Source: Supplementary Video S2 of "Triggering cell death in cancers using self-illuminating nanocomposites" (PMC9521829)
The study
The authors join 5 nm TiO2 particles to firefly luciferase through a Dopac linker (TiDoL). ATP and luciferin are meant to power the particles without external light and generate superoxide. They test the particles on cultured cells and mouse tumours.

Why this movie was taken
TiDoL is linked to C225 (cetuximab), an antibody against EGFR. The caption describes two parts: HCT116 human colon cancer cells, which express EGFR highly, and YAMC, conditionally immortalised young adult mouse colonocytes, described as lacking EGFR. Cells are in HBSS with TiDoL-C225 and ATP; three aliquots of luciferin are injected. Imaging is confocal transmission mode (grey), with no fluorescent marker, magnification ×126. Each part is said to run from 30 min before to 180 min after activation, one frame every 20 s; injection frames and the switch between parts are not known. No scale bar is visible in the frames seen.

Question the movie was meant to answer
Does cell morphology change after luciferin is added, when and how, and do the two cell types compare or differ?

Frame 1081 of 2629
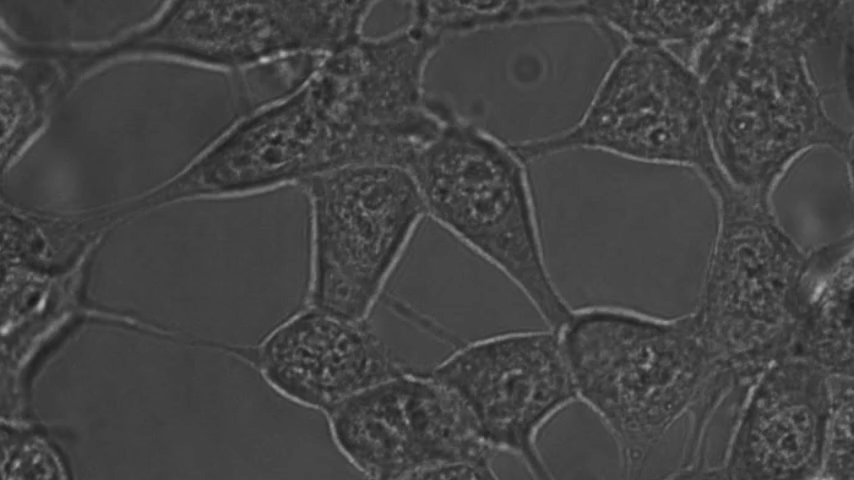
These HCT116 colon cancer cells are still spread and holding one another under tension as a magnified replay of the first minutes after luciferin begins. The opening title names them as HCT116 with TiDoL-C225, a card then says 60 µl of luciferin was injected, and this view returns to the first images after that card. Free edges curve smoothly inward between anchoring points, as expected when cortical actomyosin pulls against adhesions. Thin processes bridge the gaps, including a long strand joining two cells; these may be retraction fibres or remnants of earlier contacts.

The experiment tests whether superoxide made at the cell surface breaks this mechanical balance. Cetuximab should hold TiDoL on EGFR-bearing HCT116 cells. Luciferase then oxidises luciferin using ATP and oxygen, and the energy is meant to excite the TiO2, which passes electrons to oxygen. Superoxide and its products could damage membrane lipids, cytoskeleton and mitochondria, so blebbing, retraction or swelling would be plausible responses.

The cells show no blebbing, rounding or detachment here. Before luciferin they already moved very little, becoming almost still by the end of that segment, while their nuclear texture grew slowly more contrasted. Stillness is therefore their starting state and cannot by itself count as injury, and part of any later coarsening may continue a trend that began before the dose.

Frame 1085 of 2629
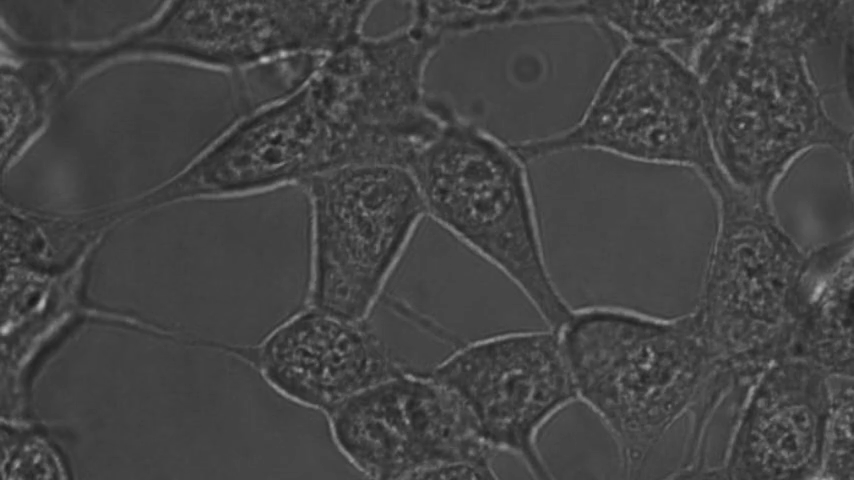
The HCT116 cells hold their mechanical balance over this short interval: cortical tension and adhesion still match, so no edge advances or retracts. The spindle-shaped cell keeps its long tapered process, its junction with the cell below stays closed, and the thin strands across the gaps neither snap nor shorten. Its nucleus and dark nucleoli keep their size and place, which argues against rapid swelling or condensation. Fine cytoplasmic texture differs slightly, perhaps from small organelle movements, but too little to count as directed transport.

If this clip spans the stated 180 minutes after activation, four movie frames cover about two minutes. Acute membrane rupture or vigorous blebbing could show on that scale, and neither appears. The cells still look as they did at the end of the pre-luciferin segment, so either the dose has not yet reached them or its chemistry has not yet altered their shape. Slower oxidative injury, such as ATP loss or gradual cytoskeletal failure, could be under way unseen.

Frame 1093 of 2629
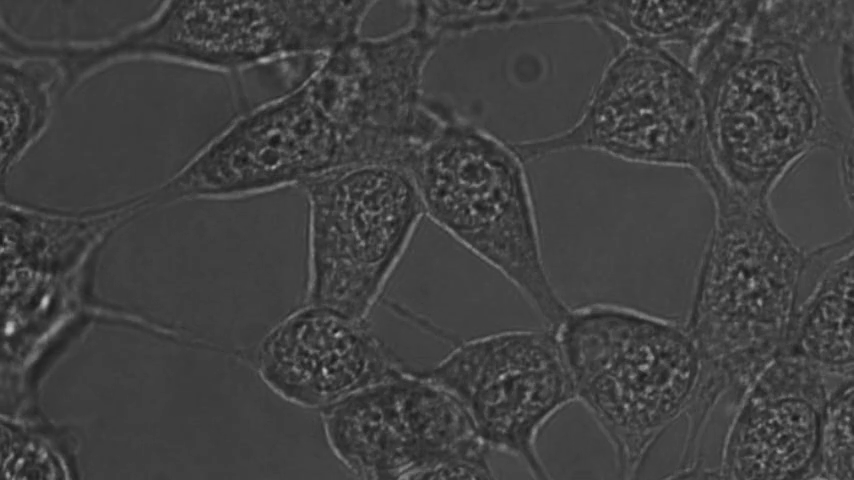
Nuclei across the HCT116 cells abruptly take on a sharper outline and coarser granular contents, while the cells stay spread and attached. Nuclear contrast rises by roughly a fifth to a third in one step and then holds, on top of a slow rise that was already under way before luciferin. At the same moment floating material beside the neighbouring cells is swept away, so the saline was probably stirred, most likely by the injection itself. The elongated bridging cell also pushes its free edge slightly into the gap. I see no blebs or general retraction.

Two readings compete. Chromatin may be compacting as ions, water or ATP levels shift; in HeLa cells ATP depletion compacts chromatin within 10 minutes [PMC3694102], and a sudden change in the saline could act faster. Alternatively, the disturbance moved the focus into the nuclei, which would explain the simultaneous onset and the altered rims along cell edges. A strand crossing the gap changes little in contrast, which argues against a large focus shift but does not exclude a small one. Injury is not established; further coarsening, swelling or retraction would favour it.

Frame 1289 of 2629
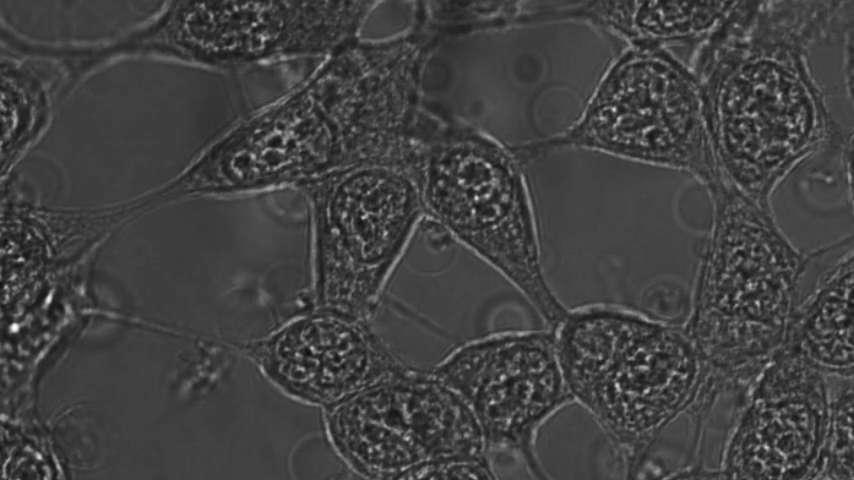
The HCT116 cells now look injured: their membranes probably come away from the cortex as blebs, while chromatin texture coarsens further inside nuclei of nearly unchanged size. The first thin-walled, almost empty sphere bulges from the border of the small rounded cell soon after the nuclear step. It inflates to more than half a nuclear length across and then stops growing. Others follow one by one along neighbouring borders, each starting as a small cap and enlarging in place. That growth from the cell edge favours blebs over vesicles settling from the saline. None retracts, unlike motility blebs, which usually shrink within minutes as actomyosin reassembles beneath them, so the cortex is probably failing to rebuild.

Nuclear texture nearly doubles relative to the start of this clip and levels off, while a strand in the gap keeps its contrast, so focus alone does not explain it. Grainy debris also drifts in and settles near a long strand; it is not derived from a sphere. Late in the interval, grains appear inside a few spheres.

Cell bodies neither shrink nor fragment. Their stillness says little, because they were nearly motionless before luciferin. Lasting blebs and coarse chromatin fit ion imbalance or ATP loss better than classical apoptosis. Superoxide is a plausible cause after the luciferin card, but fluid addition and luciferin alone are not controlled for, and membrane rupture is not shown.

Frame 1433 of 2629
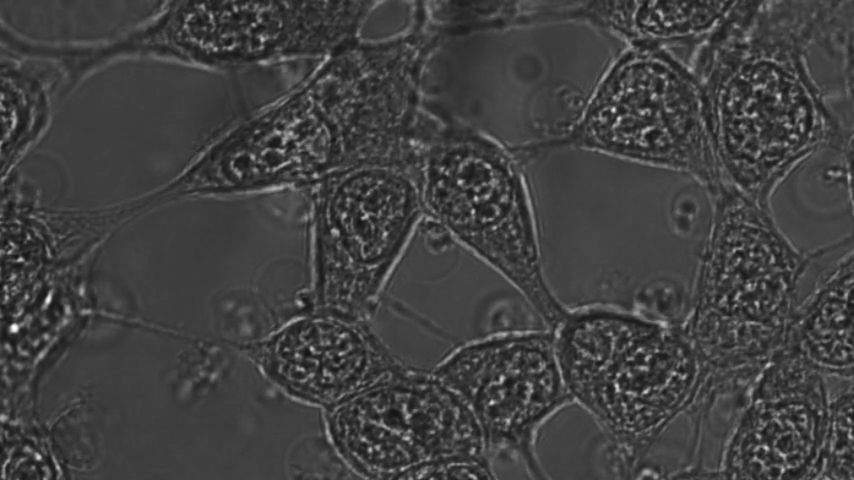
The presumed blebs of the HCT116 cells persist as closed spheres, and several now hold small grains. The grains do not replace the spheres: thin round outlines remain visible around them. Above the binucleate-looking cell, the sphere that already held grains gathers darker ones. Beside the neighbouring cell, faint specks come into view within a sphere and sharpen into a pair of dark bodies, which then shift across the sphere before settling. Grains in the sphere next to the small rounded cell stay fixed. Others, including the faint sphere beneath the central V-shaped junction, remain nearly empty.

The outlines survive, so I see no evidence of collapse or tearing. The grains could be organelles or granules entering from the cell body through a wide bleb neck, or suspended debris settling on the spheres; drifting clusters seen in the saline make the second likely for some. Their movement within one outline suggests loose particles rather than crumpled membrane.

None of the spheres I followed retracts, so the cortex beneath them has probably not recovered. Chromatin stays coarse at a plateau, and cell borders barely move, as they did before luciferin. I see no cell or nuclear swelling, which weakens a reading of full oncotic injury. Neither death nor its cause is established.

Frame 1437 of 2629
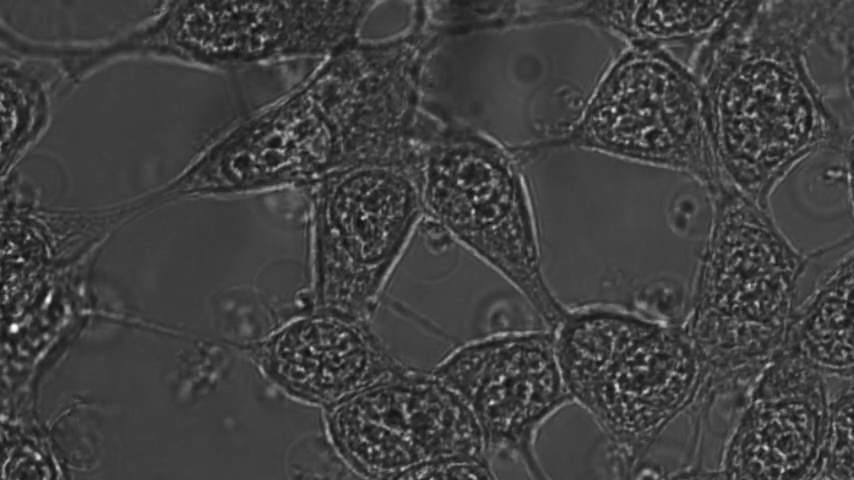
The HCT116 cells show no visible change in shape or attachment. Free edges, the tapered processes and the thin strand between cells all hold their positions, and the nuclei keep their outline and coarse chromatin. Small differences in granule texture are too slight to show organelle transport or further condensation.

The spheres and their contents also stay put. The paired dark bodies keep their spacing inside the sphere beside the neighbouring cell, after shifting across it earlier, and the grains above the binucleate-looking cell remain within their sphere against its border. Loose particles this small would usually jiggle in saline, so these have probably stuck to the sphere's membrane or become lodged. That does not show whether they came from the cell or from suspended debris.

No sphere retracts or breaks over these few frames. So brief a pause cannot distinguish dead cells from living but immobile ones, especially as these cells were almost immobile before luciferin.

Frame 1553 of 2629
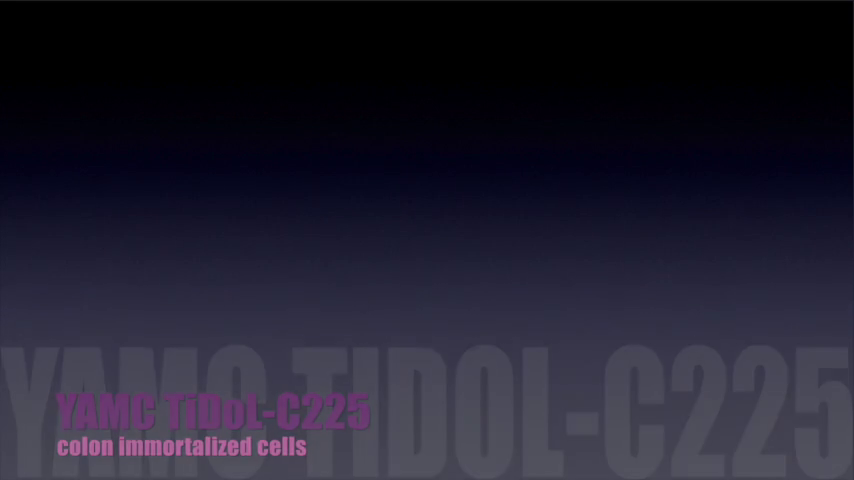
The movie now turns to the YAMC comparison, and no cells are visible during the title card. The HCT116 part ends with cells still attached, bearing lasting spheres and coarse nuclei; their later fate is not shown.

If antibody binding concentrates superoxide at the membrane, YAMC cells should keep their borders and nuclear texture longer. The contrast may not rest on absent EGFR alone: other work used EGF-stimulated YAMC cells and compared them with an EGFR-null YAMC line, so the parent line does carry the receptor [PMC7933808]. Cetuximab, however, is specific for human EGFR and did not detect the mouse receptor on other mouse lines [PMC5844743]. Either way, little TiDoL should stay on their surface, although any left free in the HBSS could still make superoxide nearby.

Similar spheres and chromatin coarsening in YAMC cells would point to unbound particles or general stress, such as fluid addition or prolonged imaging in saline. Their absence would support targeting without proving it.

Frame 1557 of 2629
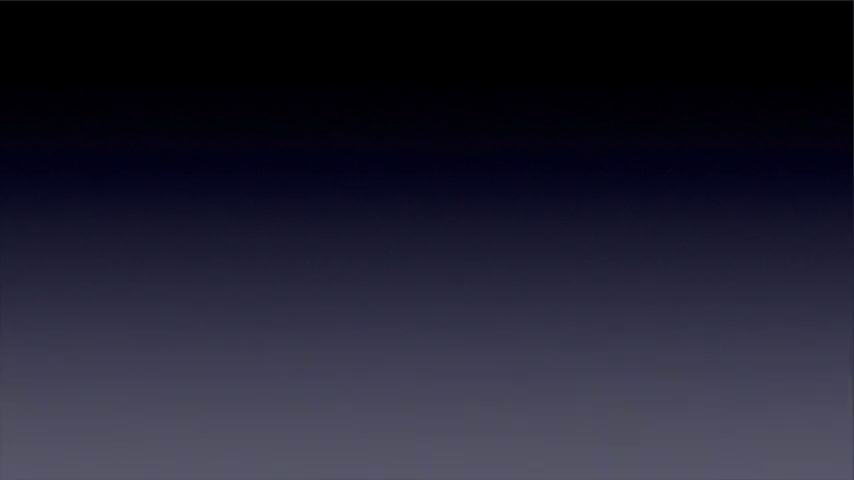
No cells are visible yet: the title has cleared to an empty background, so this interval says nothing about how YAMC cells respond. The blank is an editing transition, not cell loss, and it cannot be counted as biological time between the two cultures.

The first YAMC frames will matter most as a reference. These cells carry a temperature-sensitive SV40 T antigen, known to keep them proliferating at 33 °C and to lose activity near 37–39 °C, so their starting spread, motility and nuclear texture may differ from HCT116 for reasons unrelated to EGFR. Each line is therefore best judged against its own earlier state. HCT116 cells barely moved even before luciferin, so motility is a poor basis for comparison. The useful test is whether YAMC nuclei coarsen in a step and whether lasting spheres inflate from their borders.

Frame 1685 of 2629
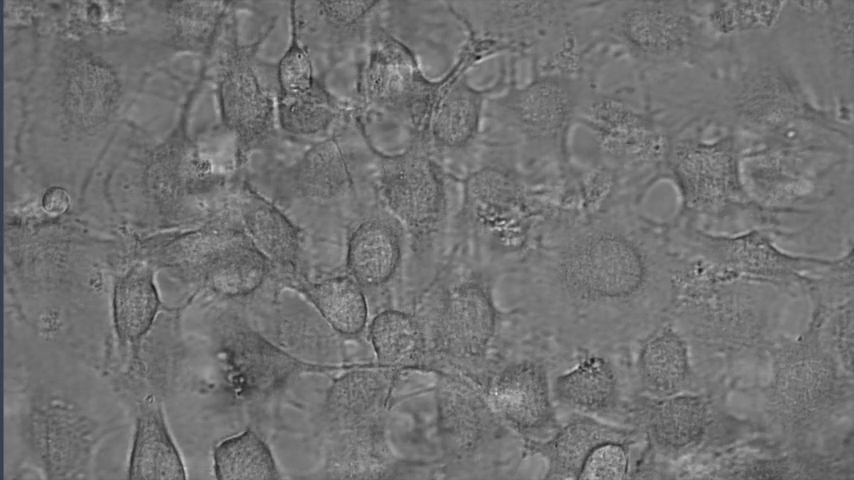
The YAMC cells hold their attachments while their thin margins shift slightly, so cortical tension and adhesion are balanced but not frozen. The spindle-shaped cell keeps its tapered ends and contacts, the long thin process between neighbours neither shortens nor snaps, and nuclei keep their size and grain. I see no new blebs, rounding or retraction. The segment holds only about six or seven distinct images, shown twice in succession, so it is a short sample of the resting cells; its real duration is uncertain, but it cannot show half an hour of stability.

Some features that might be taken for injury are already present. Many cells look granular, clear rounded profiles sit beside the spindle cell and elsewhere, and a small round body, perhaps a detached cell or fragment, lies against a neighbour. Dark granules remain clustered on some cells, possibly vacuoles or adhering particles. Granular texture and clear profiles alone are thus weak evidence of superoxide damage; spheres that inflate from a border remain more informative. This stability cannot yet show YAMC resistance.

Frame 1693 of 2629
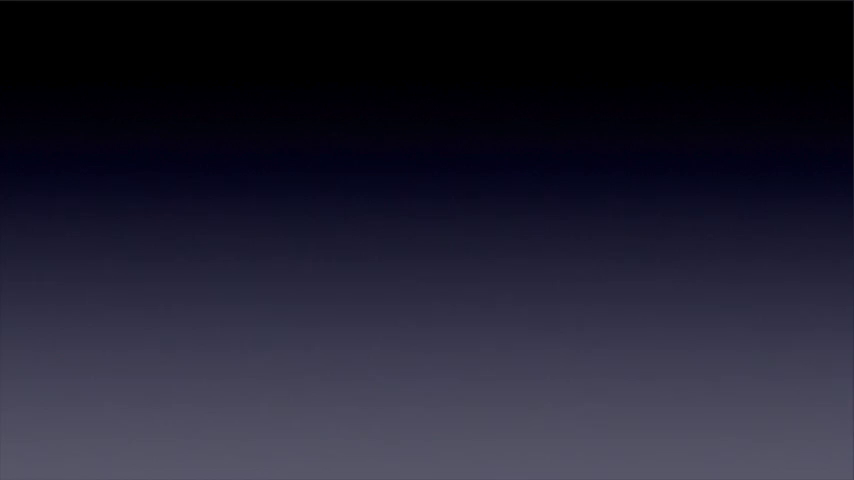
The YAMC cells are out of view, replaced by an empty background like the one around the earlier title card, so this interval shows no response. It is an editing break, not cell loss. The last visible cells were still attached, with intact tapered processes and no new blebs.

The same kind of break led to the luciferin card in the HCT116 part, so this one probably marks the change from resting period to activation, though no text confirms it yet. If so, the slightly shifting, granular YAMC cells are the pre-luciferin reference. It is a thin one: a few distinct images shown twice, too short to reveal slow contraction or spreading already under way in saline.

On that reading, clear profiles and granules already present cannot be blamed on luciferin-driven superoxide. New spheres, faster border retraction or nuclear coarsening in the same cells would be the meaningful signs.

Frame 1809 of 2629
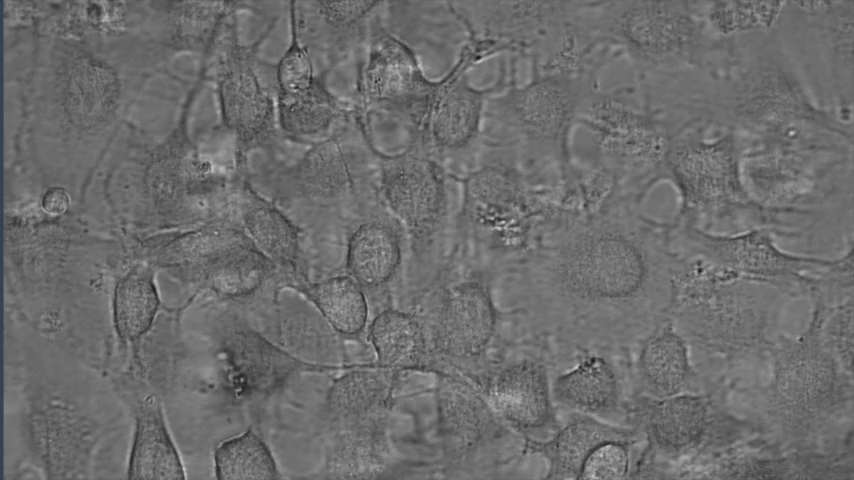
The YAMC cells still hold their shape and attachments in the first images after activation. The intervening card reads "60 µl of luciferin added", which confirms that the break separated baseline from activation and matches the card in the HCT116 part, though not whether this is one aliquot or the total. The spindle-shaped cell keeps its tapered ends, the long process still bridges its neighbours, and nuclei remain oval and evenly granular. No nuclear step like that in HCT116 appears. The clear profiles, the small round body and the dark granules on some cells were there before luciferin, so they are not responses to it.

Luciferase normally starts within seconds of meeting luciferin, ATP and magnesium, so chemistry could already be running wherever particles remain. Superoxide is charged and short-lived, and crosses membranes poorly; if made in the saline rather than on the cells, it would mostly become hydrogen peroxide, which these cells could probably clear for a time. The margins have moved less across the card than they did during the baseline images, so little time has probably passed. This shows no immediate collapse, but not resistance.

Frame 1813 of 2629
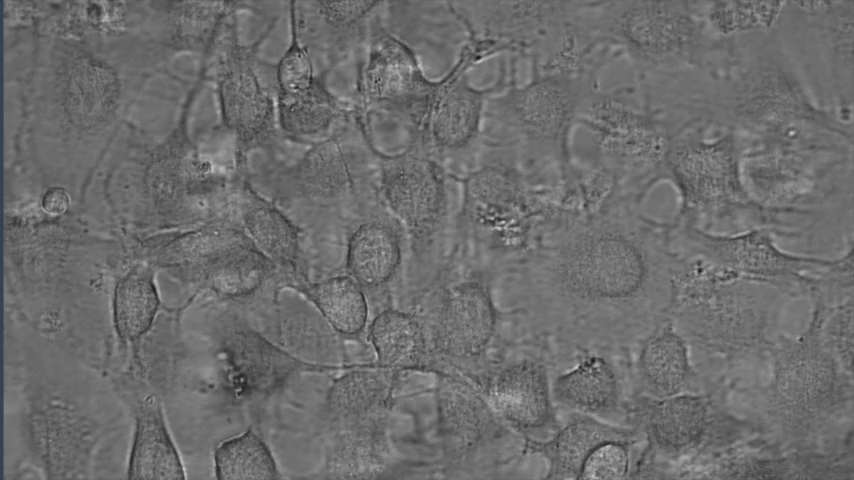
The YAMC cells do not visibly change over these few frames. The round body stays beside its neighbour with a smooth, closed outline, and the two slender processes near it keep their length and curvature. The granular cell bodies around them neither spread nor withdraw.

Thin processes have a lot of membrane for little cytoplasm, so they would probably be among the first parts to bead or retract if calcium flooded in or their cytoskeleton failed. Their smooth persistence argues against an abrupt membrane injury at this moment. It does not exclude slower oxidation of lipids or thiols, which need not alter shape.

Four frames here show only one or two distinct images, too few to reveal crawling or rearranged contacts. The lack of motion therefore says little about viability, and the comparison with the HCT116 cells still depends on whether new spheres appear later.

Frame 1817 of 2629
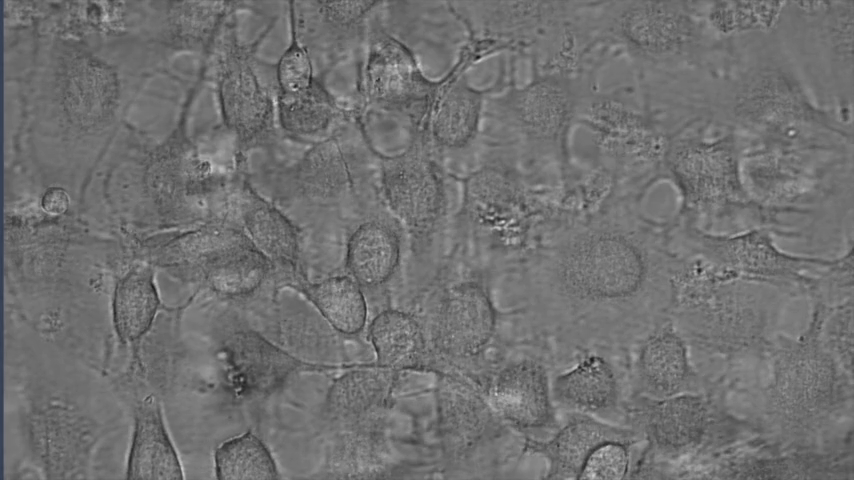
The YAMC cells again show no change in shape or attachment, so nothing yet resembles an injury response. The spindle-shaped cell keeps its concave edges and drawn-out process, the cell below it keeps its cap of dark granules, and the clear rounded profile nearby neither swells nor collapses. Some borders and a faint round outline look crisper, but they sharpen without moving, which a slight focus shift explains better than swelling or a new bleb.

Those taut edges mean that cytoskeletal tension and adhesion have not failed. They do not prove active contraction, because myosin deprived of ATP locks onto actin and can hold a shape for a while. The ATP added to the saline would not settle this, since it crosses intact membranes poorly and mainly supplies luciferase outside the cells. Probably only a minute or so has passed, so slower injury remains possible.

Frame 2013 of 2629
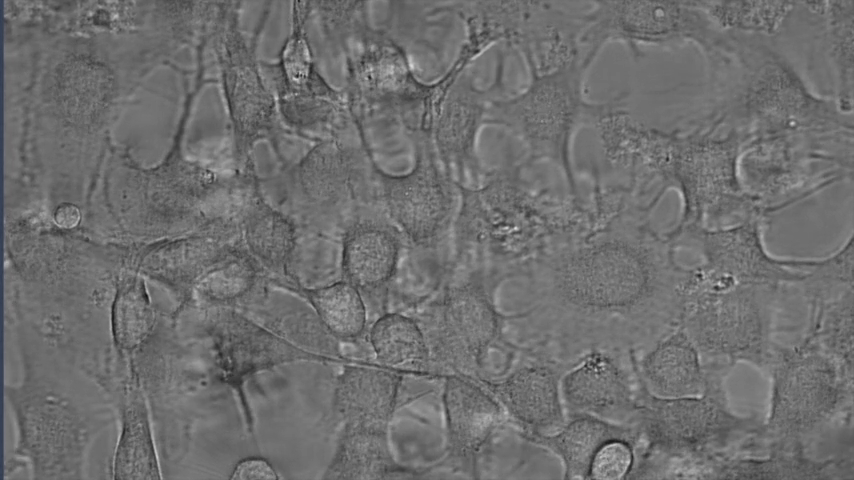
The YAMC cells now pull back their thin margins, so clear gaps open across the layer. Openings near the trailing-process cell widen first, then others appear elsewhere, most with smooth concave edges as expected when cortical tension overcomes adhesion. The cell below the one with clustered dark granules withdraws and rounds its top, while a stalk between them, probably a retraction tail, becomes visible. The nucleated cell bodies mostly stay attached, oval and finely granular. Edges move about twice as far between images as they did before luciferin. The staggered growth fits retraction better than focus alone, and takes about an hour if the YAMC footage spans the stated 180 minutes.

Peroxide from unbound particles could drive this: in endothelium it activates Rho-dependent contraction and loosens junctions. Long incubation in serum-free HBSS, or ordinary motility, could do the same. Margins were already shifting slowly before luciferin, that reference is short, and there is no untreated culture to compare.

Some small round profiles are also new and might be blebs. However, at least one rounded profile I listed earlier has lengthened into a U-shaped opening, so some were probably gaps rather than vesicles. YAMC cells thus change shape after luciferin, without clear evidence of death.

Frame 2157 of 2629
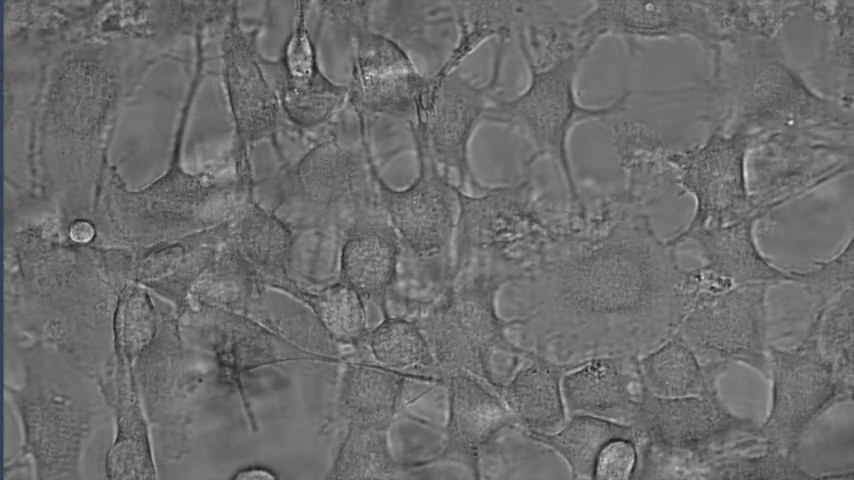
The YAMC layer keeps contracting, as cells narrow into bodies joined by taut stalks while their thin margins withdraw. Between the rounded gaps, one cell is drawn into a Y-shaped column, and the margin of the large flat cell pulls back from its neighbours. Most gaps widen gradually, but the oval one beside the flat cell opens late and quickly, leaving a ragged edge. That fits a stretched margin or contact giving way once tension exceeded adhesion.

The small round body drifts steadily by most of its own diameter, continuing a movement that began soon after luciferin. Such slow, directed movement suggests it is tethered to a contracting cell and carried along. Its slightly smaller, brighter outline could mean water loss, or just a focus change.

Cell bodies remain attached without widespread blebbing, so this still looks like active contraction rather than membrane failure. Edges move a little more slowly than at their peak earlier in this clip. The absence of inflating spheres is the clearer contrast with HCT116, because those cells were nearly motionless even before luciferin. Peroxide-driven contraction remains plausible, but serum-free stress could look the same.

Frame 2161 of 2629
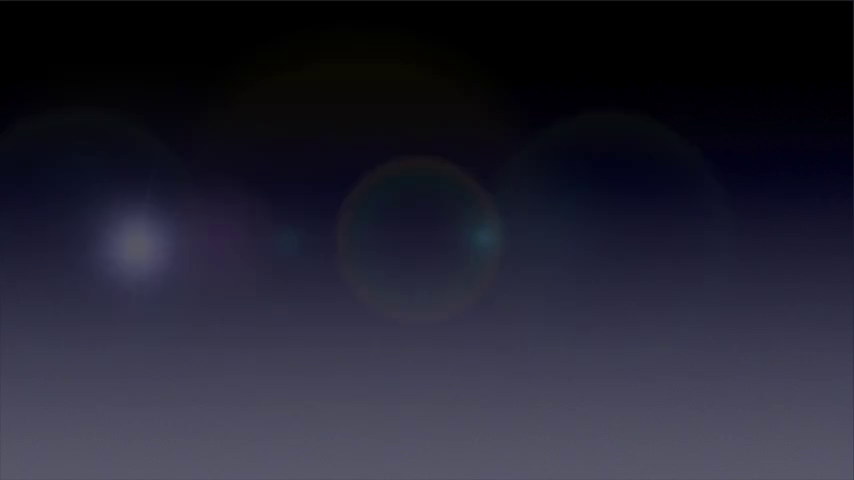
The YAMC cells are out of view behind another transition, so this interval shows no response. The last visible cells were still attached and joined by taut stalks, with retracted margins but no widespread blebbing.

The moving glare on this blank is the one that introduced the magnified replay in the HCT116 part, whereas the luciferin cards had none. This break therefore probably leads to an enlarged view rather than a second dose. If so, the cells may reappear in an earlier, less contracted state, and any jump across the cut would be time running back, not recovery.

The wide view ends with gaps still open and edges still moving slowly, so the YAMC response had not clearly finished. Whether retraction later stalls, speeds up or reverses would help separate an oxidant effect, which should track luciferase output, from serum-free stress or ordinary motility. In other studies, firefly luciferase slows after an initial flash as inhibitory products accumulate, so superoxide output need not have stayed constant.

